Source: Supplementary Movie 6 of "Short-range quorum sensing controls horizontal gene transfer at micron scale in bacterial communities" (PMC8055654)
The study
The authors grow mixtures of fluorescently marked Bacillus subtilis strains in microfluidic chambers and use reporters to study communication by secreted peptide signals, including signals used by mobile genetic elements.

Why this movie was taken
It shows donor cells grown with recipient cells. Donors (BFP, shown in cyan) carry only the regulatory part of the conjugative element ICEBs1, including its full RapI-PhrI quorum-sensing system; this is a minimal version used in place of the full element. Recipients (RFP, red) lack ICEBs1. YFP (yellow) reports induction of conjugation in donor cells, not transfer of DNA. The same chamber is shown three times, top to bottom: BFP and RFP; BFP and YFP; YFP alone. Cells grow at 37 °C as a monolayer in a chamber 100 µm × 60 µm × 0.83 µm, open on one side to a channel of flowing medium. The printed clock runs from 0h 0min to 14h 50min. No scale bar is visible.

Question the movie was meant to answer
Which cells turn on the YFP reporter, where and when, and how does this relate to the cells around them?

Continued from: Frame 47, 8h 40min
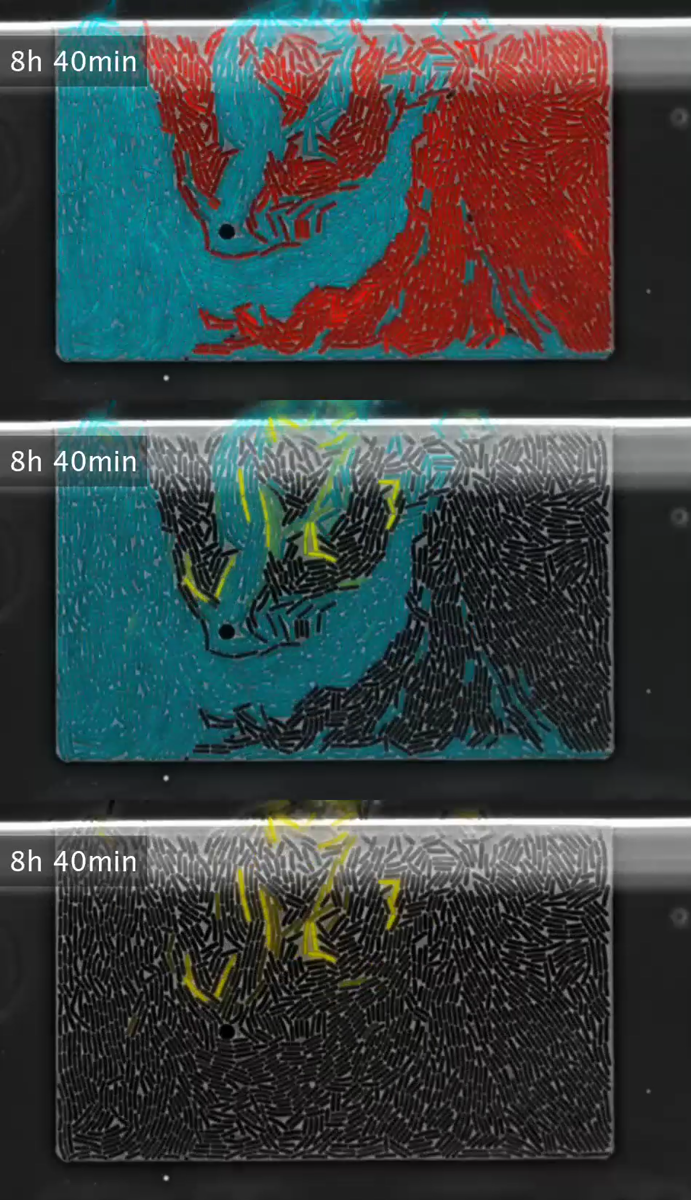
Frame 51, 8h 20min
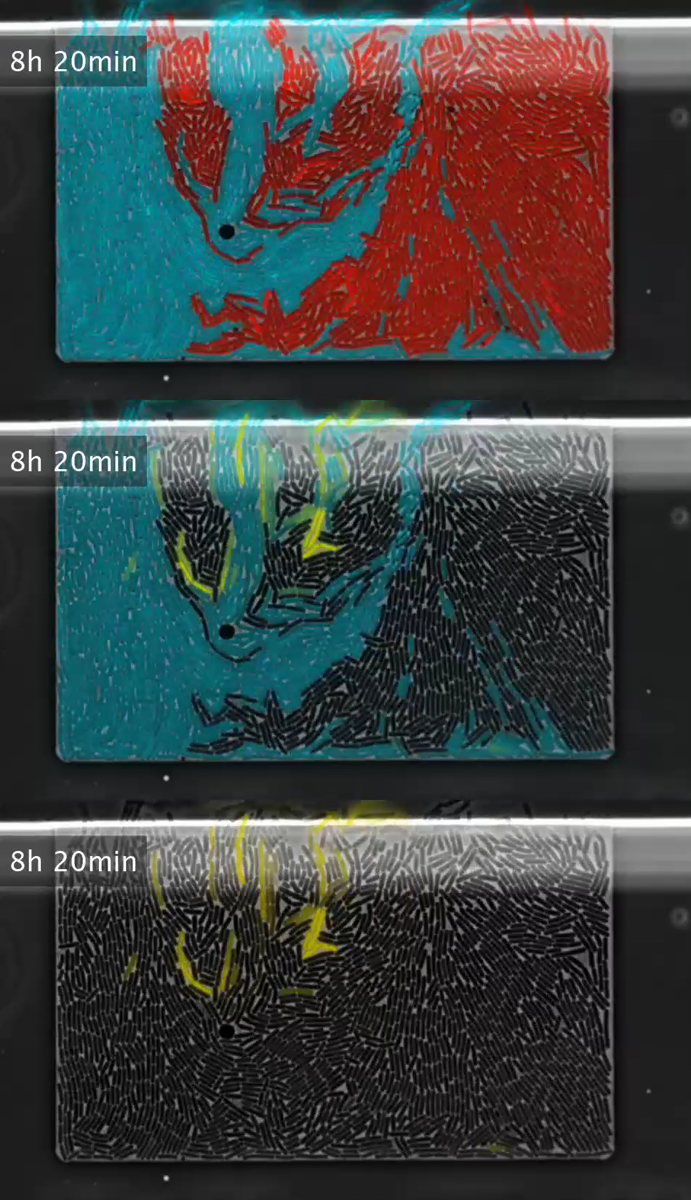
Donors are being recruited along both flanks of the small recipient clump near the pillar. Faint YFP appears in donors facing it from the solid mass and in the edge file of the central column, while the bright arc beneath the clump lengthens undimmed. Beneath the inner clump, a donor in a file confined between recipients gains weak YFP, as expected if RapI is freed where few siblings supply PhrI.

The back-wall donors are no longer uniformly dark: one near the large recipient block shows a faint, persistent signal. The earlier lack of response there may therefore partly reflect delay or low probability.

Two cases weaken a strict neighbour rule. A bright donor stays bright inside the central column, where stable YFP could outlast inhibition. A donor within the solid mass, invisible at the start, becomes dimly positive while 5 to 9 µm from the nearest recipient, so it is probably induced stochastically or by damage rather than by low PhrI.

The bright file on the inner clump's far flank is flushed out. The donor band behind it narrows between recipients, yet remains largely off.

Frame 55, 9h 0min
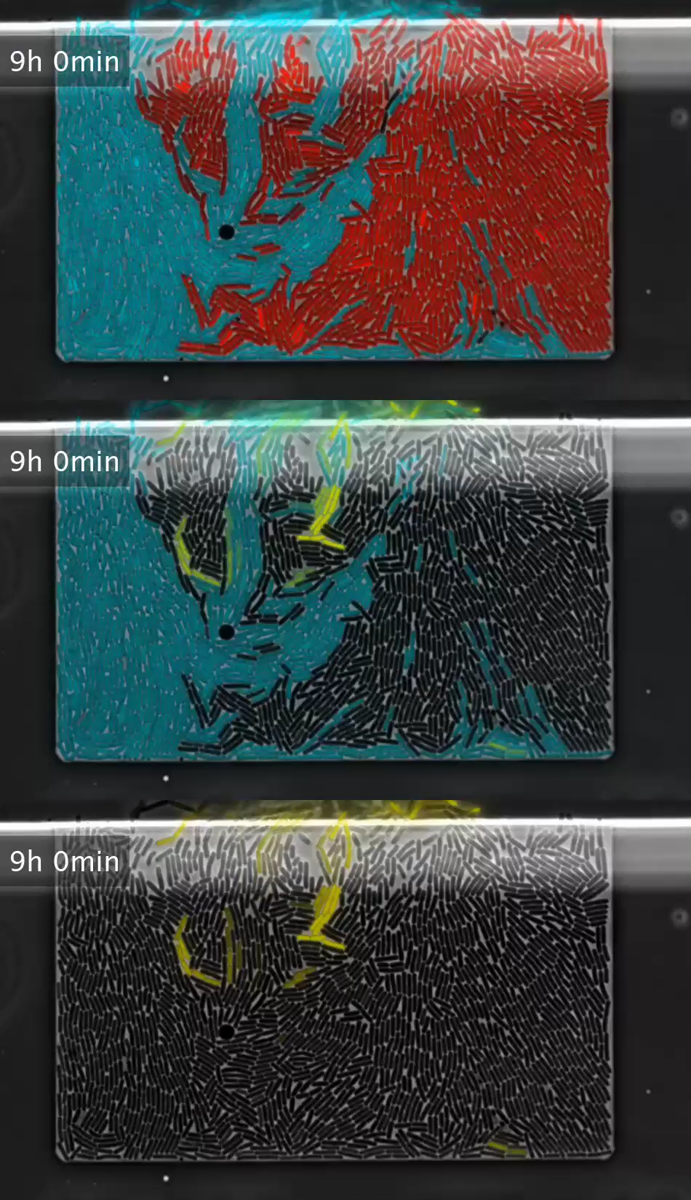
Induction has now taken hold at the back wall. The faint donor beside the large recipient block becomes clearly brighter as it elongates into what looks like two cells end to end, so YFP synthesis is outpacing dilution. This supports slow or infrequent activation there over a fixed inability to respond, although most donor streaks nearby remain dark.

Near the pillar, the thin recipient files break into short pieces and single cells surrounded by donors. Donors touching these isolated recipients stay off, probably because surrounding siblings still supply enough PhrI to restrain RapI. Donors lining the small recipient clump keep YFP, as does the file beneath the inner clump, which stays only moderately induced.

In the central wedge, cells beside the brightest file also gain YFP, making delayed activation of its core more plausible than I allowed at 8h 40min. The dim donor inside the solid mass disappears within one frame, leaving an empty gap among its neighbours, so it probably lysed. Its brightening far from recipients was real, but its fate suits a damaged cell better than one released from PhrI.

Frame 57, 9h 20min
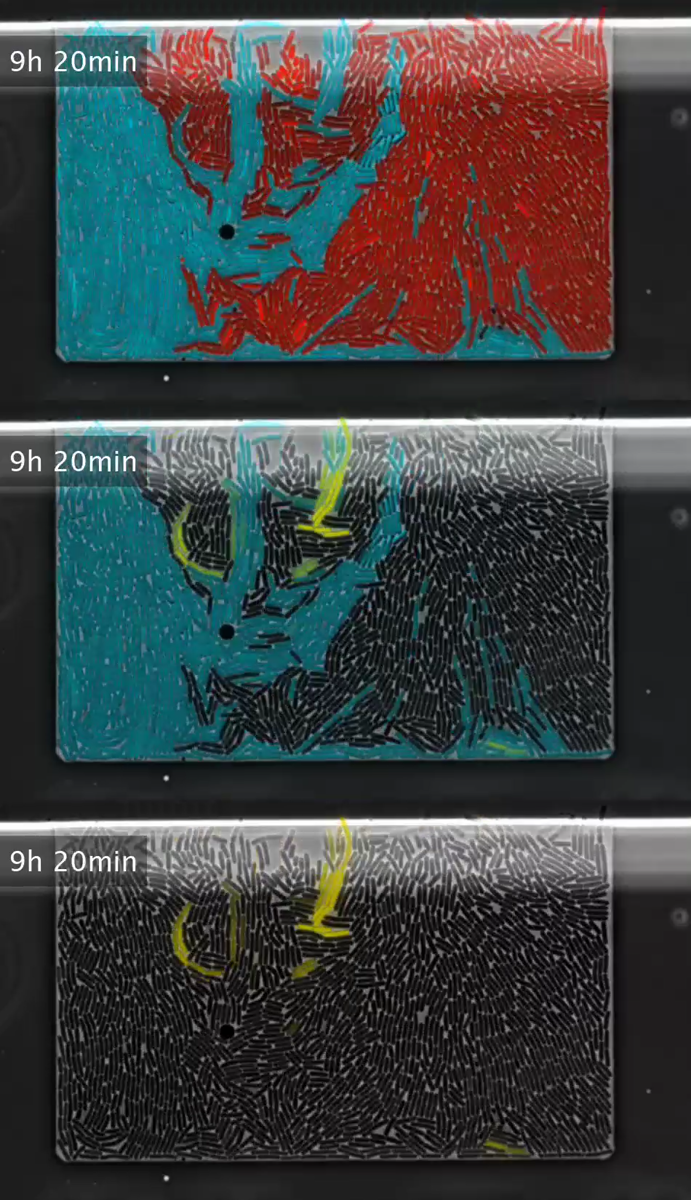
Donors committed to induction hold that state through another round of growth, while a new donor front reaches the channel without switching on. The arc flanking the small recipient clump keeps its YFP as it bends around it, and the bright central file stretches to the opening undimmed, so synthesis probably still offsets dilution. The donor band between the pocket and the large recipient block lengthens into a continuous dark tongue along that block. Many of its cells touch recipients and some lie close to the flow, but nearby siblings probably still supply inhibitory PhrI, or YFP has not had time to accumulate.

A faint YFP signal emerges in a donor beside the pillar, near isolated recipients. If it persists, it will qualify my 9h 0min statement that donors there stay off, although its sibling-rich surroundings make this a weak case for simple relief from PhrI.

The back-wall donors stay on without clearly brightening further. The edge file of the central column also remains only weakly induced, so activation still appears graded.

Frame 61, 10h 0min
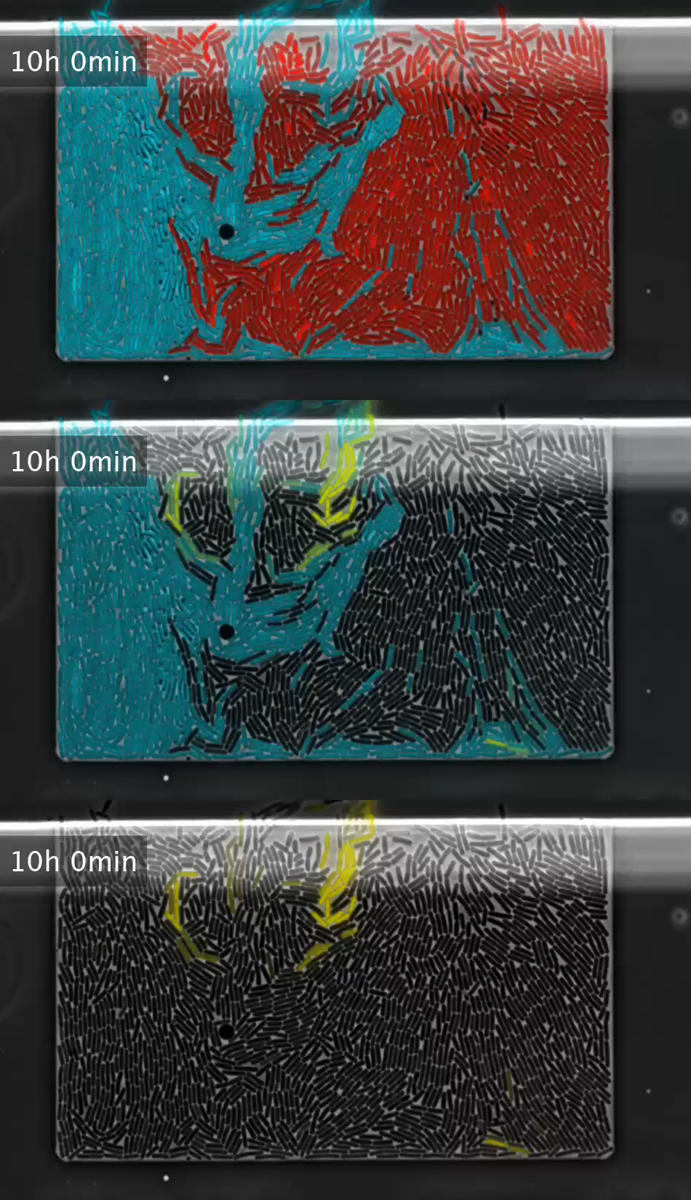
Induction spreads along recipient-facing files, and a donor streak inside the large recipient block may now be joining. Beneath the inner recipient clump, the moderately induced donors extend into a longer file and keep their YFP, so synthesis probably keeps pace with growth. The wide donor band just behind them stays dark, again suggesting that PhrI from siblings restrains RapI within a few cells. The bright central file buckles while feeding cells into the channel.

In a narrow donor streak leading from the back wall, a faint YFP signal appears at the end of the interval. If it persists, it favours slow or probabilistic activation there over an inability to respond.

The dark tongue loses its outer end within one frame interval, and recipients close the gap. Such rapid export makes too little time a plausible reason for its lack of YFP. The faint signal near the pillar does not strengthen, so it remains weak evidence. The lower end of the arc around the small recipient clump looks dimmer, but a focus shift could contribute.

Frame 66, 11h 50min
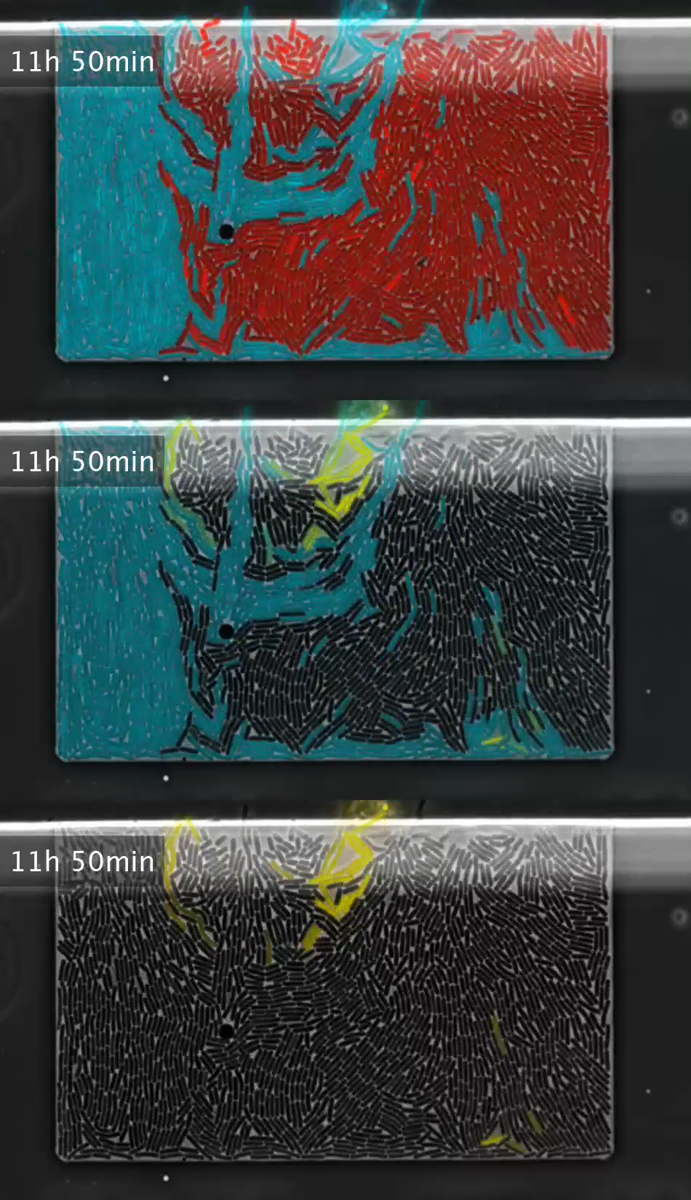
Induction is taking hold among the back-wall donors, so their long darkness looks like slow or infrequent activation. The faint signal in the narrow donor streak persists and brightens somewhat as its cells are carried outward between recipients. More donors near the streak's base gain weak YFP, while their bright neighbour stays on. PhrI is probably low enough there to free some RapI, but most adjacent donors remain dark, so local recipient abundance raises the chance of induction without fixing it.

In the pocket, the bright central file buckles into a broader cluster at the opening, still strongly on. The arc around the small recipient clump stretches to the channel but its YFP looks weaker, so dilution may now outpace synthesis. The central donor column thins to a few cells and loses its weakly induced edge, yet stays off. Nearby siblings may still supply PhrI, or the thinning may be too recent for YFP to accumulate.

The clock again adds an hour; about 50 min passed.

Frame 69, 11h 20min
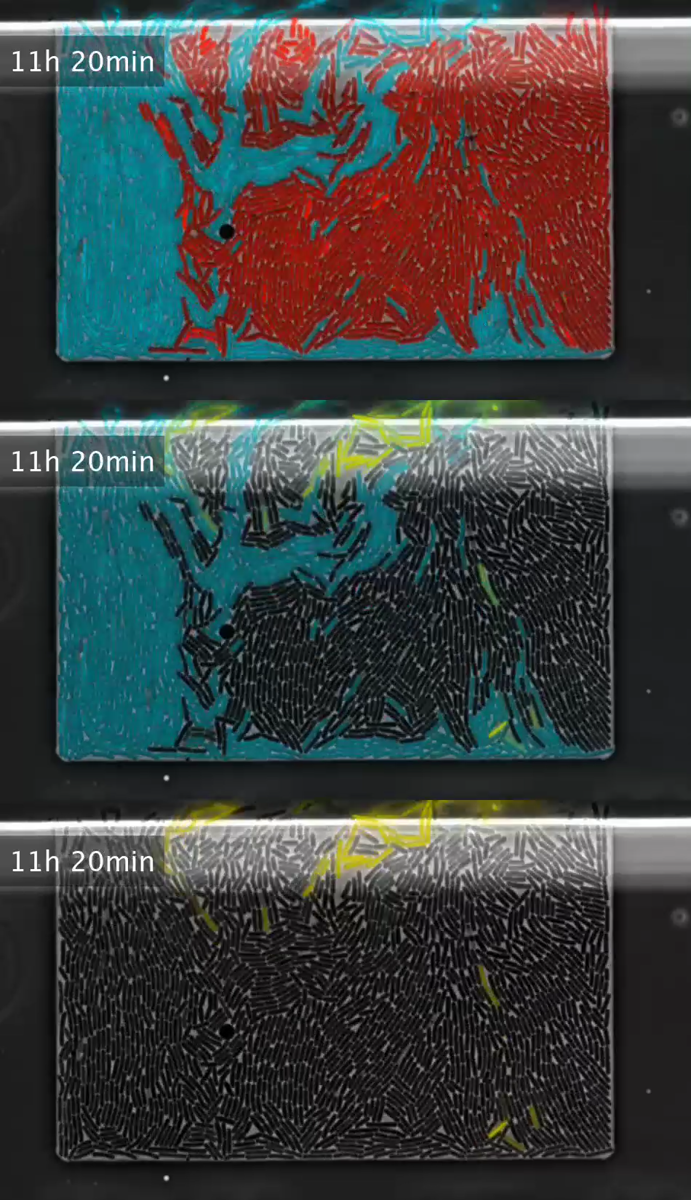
The pocket is losing induced donors faster than it recruits replacements. The bright central cluster stretches and opens as growth drives it into the channel, and its YFP stays strong to the exit, so it is exported rather than silenced. The arc around the small recipient clump drains too, leaving only dim donors at its inner end.

Behind them, the broad donor band folds outward and stays dark, even along its long border with the large recipient block. Siblings a few cells away probably keep PhrI high enough to inhibit RapI, though reporter lag could still hide recent activation.

In the thin streak from the back wall, the faint donor elongates from about 8 to 9.5 µm while being carried outward among recipients, and its YFP rises rather than dilutes. Weak donors at the streak's base and in the inner clump brighten by a similar factor, about 1.5, and brightness wavers in step between frames, so part of the gain is shared imaging change. Synthesis at least keeps pace with growth, which still fits slow activation where siblings are sparse, while most donors beside the base remain dark.

The hour error makes this interval about 30 min.

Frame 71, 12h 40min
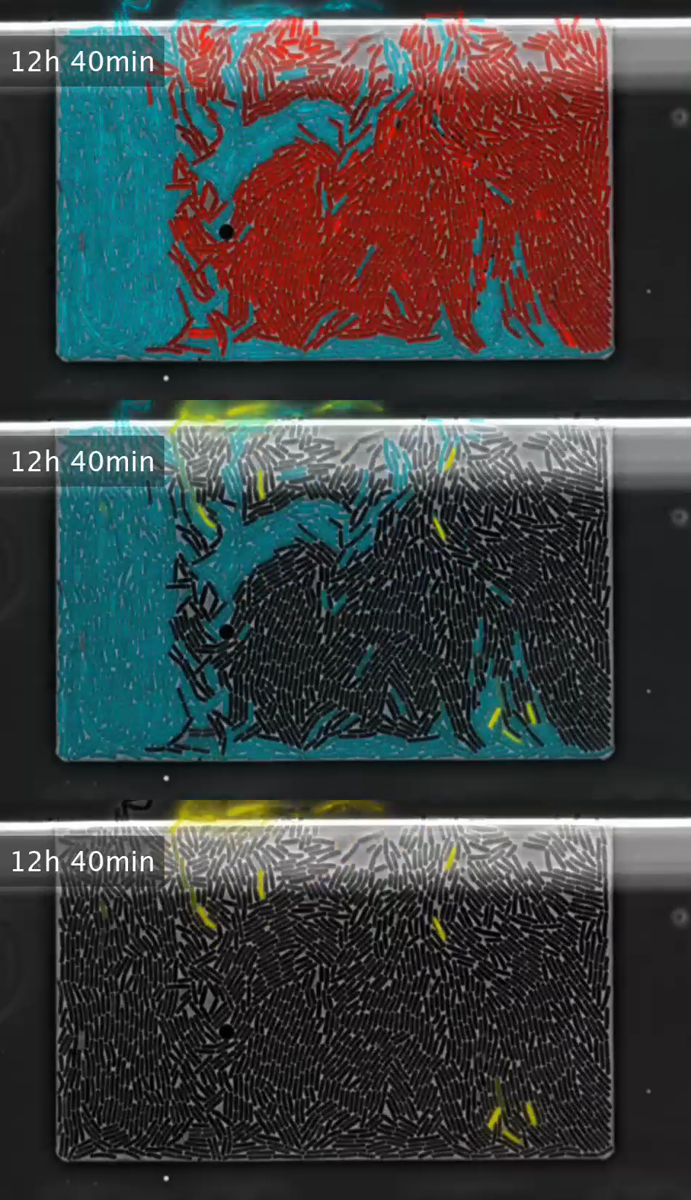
The thin streak's induced donor divides, while the pocket's oldest induced group is lost. The streak donor, about 10 µm long and still bright, is replaced within 10 min by two bright cells of about 5 µm among recipients, so the induced state probably passes to both daughters. The leading one must then have travelled about 18 µm in that time against 11 µm for the other, so the kinship is likely but not certain.

The remaining weak donors, at the inner end of the arc, in the file within the inner clump and at the streak's base, all brighten about twofold in the same 10 min, then change little. Cells so far apart would not double YFP in step through local peptide sensing, so most of this jump is probably a shared change in focus or display. It does show that none of these donors is switching off, but it cannot show that losing siblings has just freed their RapI.

The bright central cluster leaves the chamber within one frame, too fast for shut-off. The broad donor band arches over the expanding recipient block and stays dark, consistent with sibling PhrI.

The hour error makes this interval about 20 min.

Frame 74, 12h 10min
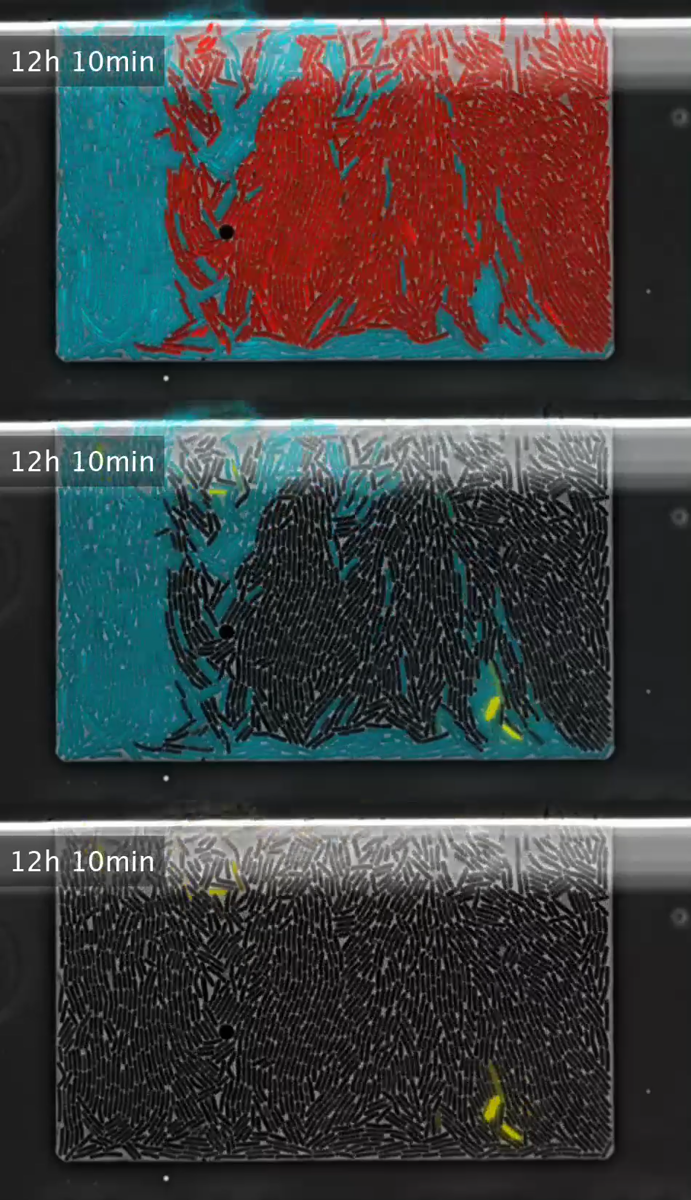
Growth and flow are now stripping induced donors from the pocket and the thin streak, while the back-wall group sustains induction. The file within the inner clump and the leading daughter in the streak vanish between consecutive frames within a few µm of the opening, so they were probably exported. The trailing daughter is lost just as abruptly while still almost 20 µm inside, where lysis is as plausible as export. The arc around the small recipient clump drains to a short bright donor and a dimmer neighbour. Bright cells held just outside the opening are also flushed away.

At the base of the streak, two donors stay strongly on and a faint one between them and the opening brightens, so induction there is sustained. A third bright donor beside them disappears within one frame, leaving only specks of YFP between neighbours that have barely moved. It probably lysed rather than switched off.

The broad donor band is driven into the opening by the recipient block and remains dark. Single donors deep inside that block also stay dark despite having few siblings nearby, so low local PhrI probably permits induction only slowly or probabilistically.

The hour error makes this interval about 30 min.

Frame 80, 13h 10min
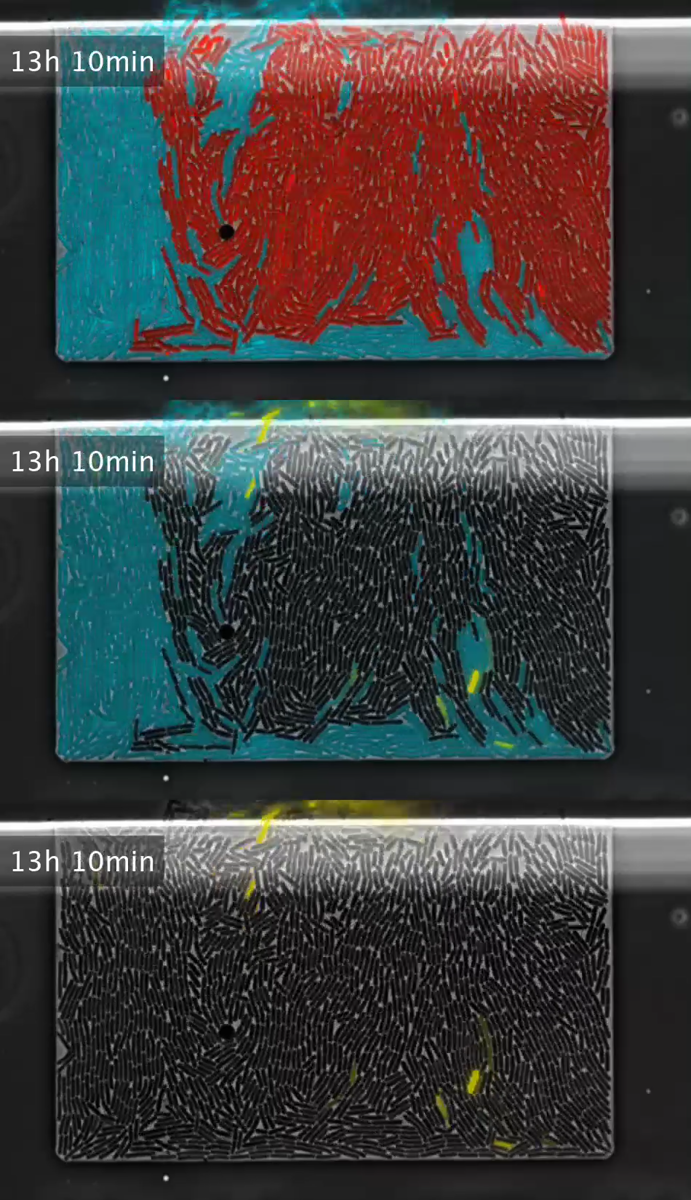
Donors are switching on at new recipient borders as growth breaks up their sibling groups. The broad donor band, dark for hours, is pinched by recipients near the pillar into a small wedge and a thin file. A donor on the wedge's recipient-facing edge then goes from barely visible YFP to bright in about 30 min while moving outward. Losing siblings probably lowers PhrI enough to free RapI, and this shows that the band's lineage was restrained rather than unable to respond. Most of the wedge stays dark.

Along the back wall, a donor beside the streak's base brightens steadily, another against the wall strengthens, and faint YFP appears in a donor file penetrating the large recipient block. Recruitment there is spreading, but slowly and patchily. One of the two strong donors vanishes between consecutive frames, too fast for dilution.

The last pair from the arc brightens and elongates at the opening before being flushed out, so export, not silencing, ends that group. This interval is truly 60 min.

